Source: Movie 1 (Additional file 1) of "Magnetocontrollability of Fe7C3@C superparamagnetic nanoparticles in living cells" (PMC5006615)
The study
The authors add carbon-coated iron carbide (Fe7C3@C) superparamagnetic nanoparticles to cultured human fibrosarcoma cells (line HT1080) and study how the particles and living cells behave together, with and without a permanent magnet nearby.

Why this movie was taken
It is part of the basic description of cells and particles with no magnetic field applied. HT1080 cells were plated on glass-bottomed dishes and given nanoparticles; the general live-imaging protocol used 24 h of incubation with them, at 37 °C and 5 % CO2. It is a single-panel, greyscale transmitted-light movie with no fluorescent marker. Individual particles are about 25 nm, but they form agglomerates large enough to see as dark specks. The protocol gives one image every 10 min for long recordings or every 1 min for short ones; which applies here is not stated. No clock or scale bar is visible in the frames supplied (85 frames, 318 by 102 pixels).

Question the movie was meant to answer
How do the cells and the nanoparticle agglomerates on the glass behave over time, and what, if anything, happens where they meet?

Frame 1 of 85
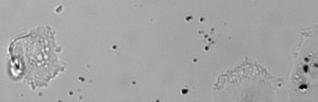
HT1080 fibrosarcoma cells crawl by pushing out thin, actin-driven lamellipodia, gripping the glass through integrin adhesions and pulling the rear forward by actomyosin contraction. Their membranes also ruffle and take up material by endocytosis or macropinocytosis, so a crawling cell can both meet and collect what lies in its path. Here that material is carbon-coated iron carbide, whose 25 nm particles are visible only where they have clumped into light-absorbing agglomerates. With no magnet, any directed movement of agglomerates should come from cells; drift or jiggling could come from the medium.

The cells are already attached and spread. The cell at the left looks polarised, with a broad, irregular, vesicle-rich lamella facing the open glass and a thick, refractile body with a curved edge on the opposite side, probably its rear; only later frames can confirm its direction. A second cell extends a ruffled margin toward the same cell-free space. Agglomerates of various sizes lie scattered there, apparently unclaimed. The cell at the right has several large ones within its outline, among granules, suggesting earlier uptake during incubation, although transmitted light cannot separate internalised clumps from ones stuck on or under the membrane. The test is whether cells avoid, push or gather the free agglomerates on contact.

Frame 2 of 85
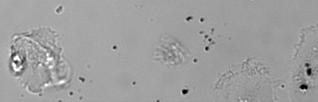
The left cell is reorganising its lamella rather than travelling. Its ragged lower margin has become a smooth, rounded lobe that now abuts a small agglomerate just beneath it, without yet moving it; toward the larger free agglomerates a thin sheet has pushed out but does not reach them. A thick ridge arcs across the cell with bright vesicles gathered along it. Local actin polymerisation plus membrane folding probably explains this; the ridge could be a dorsal ruffle, which in other cells can close into macropinosomes. The refractile body has barely moved, so calling it the rear remains unproven.

A faint, streaky patch has appeared on previously empty glass between the cells. It may be a suspended cell touching down, although a passing floating cell would also fit; persistence and spreading would decide. Agglomerates beside it stay put, so they are probably stuck to the glass.

In the right cell, by contrast, the upper clumps shift relative to the lower one, consistent with uptake or membrane attachment.

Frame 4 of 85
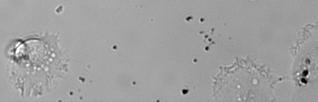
The left cell appears to have turned membrane folding into fluid uptake. The dorsal ridge has gone, and discrete clear vacuoles now ring the granular central region. This fits ruffles closing into macropinosomes that move inward, though existing vacuoles could simply have become visible. Its smooth curved margin has drawn inward while the opposite, lower lamella spreads with radial folds over the two small agglomerates nearest to it, one already under the folds and the other still in place at the margin. The rear now looks more convincing. The refractile body has slid along that margin and partly outside it, so it may be a separate rounded body or bleb, not the cell's rear as I suggested.

The streaky patch vanished without spreading, so it was passing overhead, not a cell settling.

The middle cell has extended a continuous ruffled front. At its side, a thin process reaches a small agglomerate, which has shifted while those on open glass stayed fixed, suggesting cell traction. In the right cell, the two largest clumps converge among clear vesicles, probably through intracellular transport, though surface-bound clumps could also move this way.

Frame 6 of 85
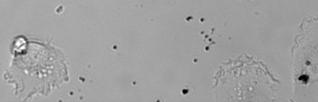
The middle cell has now captured the agglomerate its side process touched. The speck moves from the process tip to just behind the ruffled margin, then a fainter, probable trace lies deeper, while specks on open glass stay fixed. Adhesion followed by rearward actin flow probably carried it inward, strengthening the traction reading. Riding on the surface and being engulfed would look alike here, so uptake is not yet shown. Meanwhile the cell's front spreads sideways, smoothing on that flank.

In the right cell, the two converging clumps have packed into one mass while the smaller one stays separate. Transport of endosomes toward a shared site, possibly followed by fusion, would explain this.

The left cell's fanning lamella has probably made its first captures too. Both small agglomerates under its lower margin are gone from their places, and in the same interval a dark speck appears among the vacuoles, which draw into a tighter central cluster. The speck is darker than either agglomerate was, so linking them is a guess. The lamella still stops short of the larger agglomerates ahead. The refractile body rounds up at the edge but stays attached, keeping both a bleb and an adhering body possible.

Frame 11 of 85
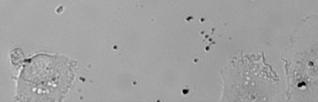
The left cell is now crawling, which settles its polarity: its smooth curved margin retracts steadily as the body advances away from it, so that margin is the rear, probably drawn in by actomyosin. The refractile body trails at the rear corner, fading from bright to pale and granular. A draining bleb or a dying cell remnant would both fit. Dark material persists at its junction with the cell as it fades, so this is probably an agglomerate dragged along.

Ahead of the now clearer nuclear outline, the many small vacuoles give way to fewer, larger ones, consistent with macropinosome fusion. The advancing flank reaches a free agglomerate, which then disappears from its place; in the same interval a second dark spot appears well behind the margin, beside the vacuoles, so the clump was probably picked up and carried inward. Uncontacted specks remain fixed.

The middle cell's near flank withdraws while its ruffles fold back, with vacuoles behind them. The right cell protrudes toward it, narrowing their gap. Its joined clumps turn and descend together but still show two lobes, so they are docked rather than demonstrably fused.

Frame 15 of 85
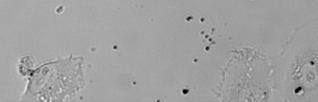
The left cell has captured another agglomerate as it advances. Its leading flank reaches the two-lobed clump just ahead; the clump then leaves the glass, and within one interval a large dark spot lies well behind the margin. Next, two fainter spots are seen, one midway and one ringed near the nucleus, and finally a single pale, ringed body beside the nucleus, so the clump may have split, or one spot may be a cell structure. Retrograde actin flow carrying it over the dorsal surface is my best guess, because its blur suggests a different height; uptake remains possible. The large clear vacuoles diminish, perhaps by shrinking or leaving focus. At the retracting rear, dark clumps rearrange but stay at the junction, and the refractile body is towed along, so it is firmly tethered.

The right cell spreads a thin lamella that appears to touch the middle cell, whose opposite flank becomes ragged and ruffled. Repolarisation after contact is possible, but not established. The right cell's nucleus is now clearer, with its compact clump beside it, fitting, though not proving, perinuclear endosomal storage. Uncontacted agglomerates remain fixed.

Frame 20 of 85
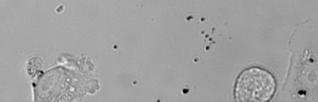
The middle cell has abandoned migration and rounded up, most likely to enter mitosis. Its ruffled front collapses first, then its flanks pull in to leave a smooth, angular body, which quickly becomes a sphere with a thick, refractile outline. In mitotic cells, adhesion disassembly, cortical actomyosin tension and osmotic pressure drive this. Detachment or early death would also fit, but there is no obvious blebbing; division or respreading must decide. A dark speck inside is lost from view as the cell thickens. The right cell's margin is left as a taut, smooth edge where the two had met.

In the left cell, the ringed body I linked to captured material disappears within one interval, just as the dark band at the rear junction lengthens toward its place. It may have joined that load, although the link is not followed directly. The dark material at the rear then splits: one clump slides along the retracting edge while the rest stays at the tethered body, so cell-bound agglomerates can be redistributed. The front throws up large folds and lobes. The main free agglomerates stay fixed.

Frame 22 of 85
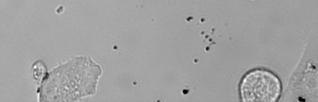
The left cell has converted its upright folds into a flat, spread lamella, probably because new actin at the margin has gained adhesion to the glass. The lobes vanish first, then the sheet's ragged leading corner pushes out while the rear advances, towing the refractile body and both dark clumps. That body is now rounder and sharply outlined, with clear vacuoles, so its earlier paling was not simply progressive draining; its identity remains open.

The right cell withdraws its upper lamella, leaving an oblique, taut edge that probably reflects tension along a contractile actin bundle. Its two dark clumps shift in the same direction by similar amounts while free agglomerates stay fixed, fitting cargo carried with the cell body rather than transported separately. Clear vesicles stay beside the upper clump.

The middle cell remains spherical and shifts slightly toward the right cell, its adhesion evidently reduced. No chromosome plate or cleavage furrow is visible, so mitosis is still unproven.

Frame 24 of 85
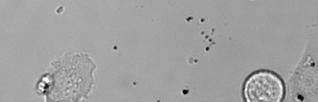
The left cell gathers its trailing load as it reshapes. The two dark clumps that had separated along the rear close up again, and the tethered body is drawn against the cell margin, becoming compact, lobed and brightly refractile. Rear contraction probably pulls them together, so their earlier separation was reversible redistribution. The body's renewed brightness probably reflects rounding or thickening, but does not identify it.

The leading corner retracts while the adjoining flank first ruffles, then spreads as a ragged sheet back toward the tethered body. Protrusion has therefore shifted sideways, and the spreading noted earlier was not sustained as forward advance.

The middle cell becomes rounder and edges further toward the right cell; with no plate or furrow, it still fits early mitosis without proving it. In the right cell, the upper clump shifts back and forth relative to the lower one, which turns and looks more compact. This weakens my view that both simply ride with the cell body. Established free agglomerates remain fixed, but a pale speck newly arrives beside one of them with no cell nearby, so the medium is still delivering material to the glass.

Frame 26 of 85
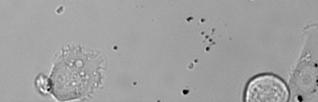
The left cell is polarised again, and pulling against its trailing load. Its front fans out with a fringed, ruffled margin, while its rear draws into two taut, smooth edges converging on the tethered body, with dark clumps held in the neck. The body first lies farther out, then follows the cell's advance, so rear tension probably tows it. Clear vacuoles appear behind the ruffles, one large, fitting renewed macropinocytosis, though flattening could reveal existing ones.

The round middle cell broadens slightly toward the right cell. Anaphase elongation is possible, but no chromosome plate or furrow is visible, and much of the cell lies outside the view.

In the right cell, the upper clump moves away from the clear vesicles, so they are probably separate compartments. Another clump appears beside it, either newly in view or split off. A thin lamella also extends upward.

The pale speck newly settled on open glass swings around its fixed dark neighbour without cell contact before holding still, so small shifts alone do not prove traction, least of all for particles that have only just landed.

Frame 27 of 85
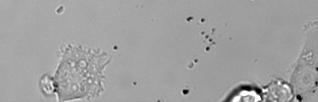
The middle cell has probably divided, which supports reading its rounding as mitosis. A single sphere becomes two unequal-looking bodies joined at a sharp notch, as expected when an actomyosin ring constricts the equator between separating chromosome sets. The broadening toward the right cell was therefore probably anaphase elongation. The body near the right cell is lower in contrast, with a lumpy, bleb-like margin, as late-mitotic cells often show at their poles; the other is strongly refractile, so it is probably taller or in another focal plane. In a companion movie of this study, an HT1080 cell stays round for about as many frames, lengthens, and then becomes two bleb-edged bodies within one interval, which is the same sequence. No chromosomes were seen here and both bodies are cut off below, so violent death blebbing or a floating cell settling alongside is not fully excluded. Two respreading daughters would decide.

The left cell keeps advancing and towing its tethered body, with dark clumps still at the junction. Its front sharpens into spiky ruffles, one process extending toward a free agglomerate without reaching it, while several clear vacuoles persist. Uncontacted agglomerates remain fixed.

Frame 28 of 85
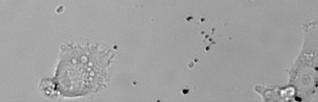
The presumed daughters are probably starting to respread. The strongly refractile sphere disappears within one interval, and a low, blunt-tipped protrusion now reaches into the space where it met its neighbour. A small, bright, lumpy body remains beside the right cell. In other cells, mitotic exit lets integrin adhesions re-form and actin-driven protrusion flatten each daughter, and so abrupt a loss of refractility fits: in a companion movie of this study, both halves of a dividing cell go from bright and blebbing to flat within about two intervals. Only one body is distinguishable here, however, so one daughter may have moved below the view, and a loosely attached cell leaving the view is not excluded.

The left cell's front process has reached the nearest free agglomerate, which has not yet moved, so this is contact without visible traction or uptake. Its angular rear rounds into a smooth arc, suggesting relaxed tension there, while the tethered body becomes knobbly and granular, still holding dark clumps at its junction. Several clear vacuoles persist, now lined up toward the leading side.

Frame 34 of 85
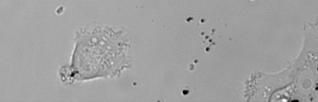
The left cell has captured the agglomerate its front process was touching. The clump first holds its place as the lamella closes in, then within one interval lies behind the margin, moved opposite to the cell's advance. That needs an active pull, most likely retrograde actin flow, although surface transport and engulfment would still look alike. The clump is then lost among granules. A dark, ringed spot later shows within the nuclear outline, but it could be a nucleolus.

The cell keeps advancing with its tethered body in tow. Its rear notches, then pulls into two taut edges, while the clumps at the junction separate and rejoin as a string reaching across the cell margin. Large clear vacuoles dwindle to a few, perhaps by shrinking.

The middle cell's lamella spreads broadly behind a ruffled front and meets the right cell. A separate refractile body re-emerges beside it, then seems to flatten. This strengthens the reading of two daughters respreading, though an incoming neighbour is possible. Uncontacted agglomerates remain fixed.

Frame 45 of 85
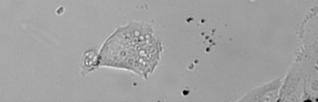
The left cell is now migrating persistently, its front and rear clearly divided in labour. The lamella keeps leading while two taut rear edges, probably under actomyosin tension, funnel back to the tethered body, which follows for about a third of a cell length, keeping pace with the cell. A short strand trailing behind it may be a retraction fibre. The front's fringe of ruffles gradually smooths, and large clear vacuoles, sparse earlier, crowd behind it again, fitting renewed macropinosome formation or fusion. The string of agglomerate at the junction redistributes into two patches along the rear edge: it stays bound but is not carried forward. The dark ringed spot persists within the nuclear region, favouring a nucleolus over captured cargo.

The cell passes close to one small agglomerate without moving it, so capture seems to need effective contact.

The refractile body flattens, and two borders then mark off a narrow spread cell between the middle and right cells, further supporting a second respreading daughter. A taut edge that had bridged the three cells gives way, the middle cell's flank sinks back, and ruffles sweep upward from this narrow strip along the right cell's edge. They probably belong to the new cell, though the right cell could be making them. Dark clumps remain beside the right cell's nucleus as both shift together, consistent with perinuclear storage.

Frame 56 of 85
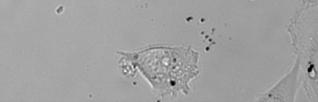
The left cell now captures its largest free agglomerate so far. The clump holds its place until the lamella reaches it, then lies well behind the margin, displaced rearward while the cell advances. As before, retrograde actin flow is the likely pull, and even a large clump stuck to glass can evidently be dislodged; in other fibroblasts a bead bound to the lamellipodial surface is carried rearward by actin polymerisation (PMC5299216). The neighbouring pair also vanishes, pale speck first and dark one after a pointed process touches it. A dark spot beside a large vacuole appears just as the dark one leaves and is probably that cargo. Uptake remains unproven; agglomerates beyond the front stay fixed. A faint new speck lands on the cleared glass well behind the cell, so particles still settle from the medium.

The tethered body rounds up brightly, then flattens and turns granular, while one junctional clump separates along a drawn-out tail, probably still adhering to the glass.

The middle cell first spreads, then narrows to a taut, pointed flank, carrying a dark speck within its outline. In the right cell, the large clumps shift rapidly upward with a clear vesicle, farther than its margin moves, suggesting cell-body translocation or intracellular transport.

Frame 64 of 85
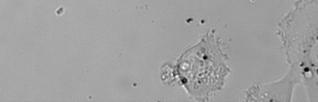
The left cell turns captured agglomerates into trailing load. After the abrupt rearward jump that marked its capture, the large clump stays almost in place over the glass as the cell advances over it, so this next stage of its passage toward the rear need not be active transport. The retracting rear then catches it and draws it along the taut edge toward the tethered body, where other dark material already sits. Cortical contraction and membrane flow probably do this, at the surface or just inside.

The front meanwhile clears the small cluster by contact: its lowest, largest clump leaves the glass first, and a new dark spot appears behind the ruffles; most of its neighbours follow. One remains at a protrusion's tip, and the uncontacted pair stays fixed. Engulfment is still unproven.

The drawn-out tail retracts and its patch moves on with the cell, correcting my view that it was anchored to glass.

The middle cell rebuilds a ruffled, vesicle-rich front. In the right cell, specks separate around the main clump, through dispersal or newly visible cargo.

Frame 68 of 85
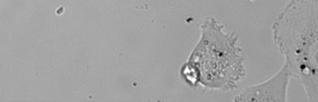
The left cell has taken one of two neighbouring agglomerates and left the other. Its narrow upper lamella reaches the small round speck, which then leaves the glass; a dark spot just inside the margin moves steadily inward for several frames, apparently becoming paler and ringed. This rearward path runs against the local protrusion, so active retrograde actin flow is more likely here than simple overrunning. The spot matches the lost speck in size and darkness and is much darker than the speck that had been at the protrusion's tip, which is drawn inward slightly earlier and then lost, so the two are unlikely to have been confused. The larger, uncontacted partner stays put.

By contrast, the dark clump near the nucleus keeps pace with the cell, so it is coupled to the cell body and may be internalised.

The rear catches up faster than the front advances, drawing the tethered body tightly in as it rounds up brightly. The large rear clump becomes a dark crescent at that junction, by redistribution or partial concealment. The neighbouring large vacuole shrinks or leaves focus.

The middle cell extends toward the left cell; specks in the right cell remain separate, probably dispersed cargo.

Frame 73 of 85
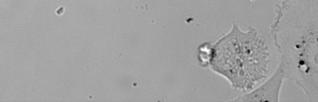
The left cell closes on its neighbours while sending one captured particle into its trailing load. The pale, ringed spot I linked to the small speck stays almost fixed over the glass as the cell advances, until the rear edge catches it and it slides toward the tethered body. It then vanishes as the dark material there extends into a band across the neck, so it has probably joined it. This favours surface transport for that speck, if the ringed spot is the same object. The black clump, by contrast, still advances with the cell body, fitting firmer coupling or uptake.

The narrow upper lamella collapses abruptly, leaving the larger agglomerate beside it untouched. Two taut rear edges now flank the body, which swings behind the cell's axis, suggesting rebalanced rear tension. Rear vacuoles dwindle.

The lower front reaches the middle cell and lies along its edge without clear overlap; whether contact will stop protrusion is undecided. The right cell's clumps stay near its nucleus.

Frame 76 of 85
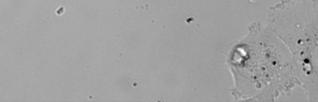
The left cell has hauled its tethered body from behind the rear onto, or possibly into, itself. The body first closes on the neck, then within one interval crosses the rear margin, which holds roughly in place, and afterwards moves a little farther inward. Simple towing cannot explain this; contraction and cortical flow probably pull it over the dorsal surface, though engulfment would look similar. It keeps a sharp outline, favouring a separate adhering body over a retracting bleb. Its dark material comes along, shifting across the body before lying on its inner side, perhaps as the body turns.

The cell also flattens, probably spreading on the glass: its crowded granular texture gives way to discrete dark specks. The black clump continues forward with the cell body, still fitting coupling or uptake.

Contact with neighbours has not stopped protrusion. The left cell's border with the middle cell is lost, ruffles appear along the gap beyond, and a curved edge crosses the contact with the right cell, suggesting overlap. The right cell's clumps stay grouped near its nucleus, and untouched agglomerates stay fixed.

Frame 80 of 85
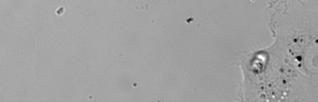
The left and right cells are now sliding past each other rather than stopping at contact. The curved edge across their junction shifts steadily downward as the right cell's clumps move the opposite way to the left cell's advance and its nuclear outline enters view. Overlap remains the best reading, but which cell lies on top is unclear. The left cell's upper ruffle collapses, and a smooth concave edge then links its rear to the right cell's ruffled margin, probably under actomyosin tension.

The tethered body moves inward faster than the rear edge follows, then becomes a smooth oval with its dark material inside its outline. Turning or burial into the cell would both fit, so engulfment is still unproven. Faint streaks behind may be retraction fibres.

The left cell's dark specks all descend with it, by unequal amounts, so they are coupled to the cell body but not rigidly; internal cargo would fit. Bright vesicles gather below them. Untouched agglomerates remain fixed.

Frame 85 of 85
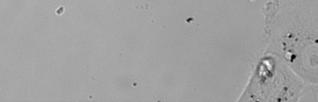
The left cell finishes by drawing its rear into a tapered tail and slipping out past its neighbours. Its outer edge turns from upright to a straight oblique line, and the concave edge linking it to the right cell's ruffles is lost. The rear is probably under actomyosin tension as adhesions there release. The tethered body ends at the tail's tip, within a faint rounded margin. It turns pale, then bright again, so the smooth oval was not progressive burial. One dark patch stretches inward from it and then draws back, while another stays at its side; both remain bound. The cell's other dark specks keep travelling with it.

In the right cell, the clear vesicle beside the main clump comes back into full view. It was already large several frames ago, so the clump had probably been lying over it and has now shifted aside, rather than the vesicle growing. The smaller clump on the vesicle's far side closes onto the main clump near the nucleus, as docking cargo would.

Across the movie, untouched agglomerates stayed fixed, whereas cells collected nearly all they contacted, without obvious avoidance. Capture is clear; internalisation is likely for some clumps but unproven here.

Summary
HT1080 cells crawl by actin-driven protrusion and rear contraction, and their moving surfaces collect agglomerates lying on the glass. The interval is unstated, so 85 frames span about 84 min or 14 h. Two clocks favour 10 min per frame, or 14 h. The middle cell stays round for about eight frames before splitting, and eight minutes would be too short for mitosis. The left cell travels at least two cell lengths in 64 intervals; taking about 47 µm for a spread HT1080 cell (PMC11957292), that is roughly 0.2 µm/min at 10 min per frame, close to the 0.21 µm/min measured elsewhere on collagen (PMC1762019), but nearly 2 µm/min at 1 min.

The left cell first ruffles and forms clear vacuoles, probably macropinosomes (frames 2-4). It polarises by frame 11, then crosses the field, collecting agglomerates at about frames 4-5 (probably), 10-11, 12-13, 29-30, 53-56, 59-64 and 64-68. Some dark material gathers at the tethered body, while other specks travel with the cell body. The body is pulled onto or into the cell around frames 74-76. From frame 76 the cell slides past its neighbours, and its rear tapers by frame 85.

The middle cell captures a speck (frames 4-6), rounds up (17-20), very probably divides (27) and respreads, with a second spread cell appearing beside it (28-45). The same sequence is seen in full in a companion movie of this study. The right cell carries clumps near its nucleus, where they join, separate and regroup.

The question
The movie answers this partly. Agglomerates away from cells stay essentially fixed, while migrating cells dislodge and collect nearly all of those they contact, without obvious avoidance. Some twenty agglomerates followed in the left cell's path were gone from their places after it passed; those just outside the path stayed. Two new specks land on the glass (24, 56), so the medium still supplies a few. Captures often begin with a jump inward against the cell's advance within one interval (29-30, 55-56), which needs an active pull rather than simple overrunning. Collection continues alongside sustained migration and a probable division, so the load does not stop these cells moving, but without untreated cells no effect on speed or health can be judged.

Internalisation is not resolved. Specks moving with the cell body (64-85) and clumps near the right cell's nucleus favour it, but surface attachment remains possible. In later work with related carbon-coated iron particles, HT1080 cells gathered aggregates on their surface within 30 min and held them inside after longer incubation (PMC6364403).

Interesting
1. Captured agglomerates have different fates. One clump is swept to the rear (56-65), another speck probably follows (68-73), and an early one may have done the same (15-16), whereas a black clump advances with the cell body (64-76). This could separate surface transport from endocytosis. I am confident of the two behaviours, not their mechanisms. Confocal imaging with a membrane dye and a surface-accessible particle label, with and without inhibitors of actin or macropinocytosis, would test it.

2. The left cell tows a refractile body through most of the movie, then draws it over its rear margin (74-75). It could be a dying cell remnant, a persistent bleb or a separate adhering cell, and engulfment is possible. The towing is certain, the identity is not. Differently labelled cells, annexin V and three-dimensional membrane imaging would distinguish these.

3. The right cell's clumps gather and disperse near its nucleus, with a clear vesicle alongside (6, 64, 85). Transport and docking of endosomes or lysosomes would fit; I am moderately confident. However, electron microscopy in that later work, after magnet exposure, found an aggregate lying free in the cytoplasm without a membrane (PMC6364403), so some clumps may have left endosomes. LAMP1 or Rab7 labelling, electron microscopy and microtubule disruption would test it.

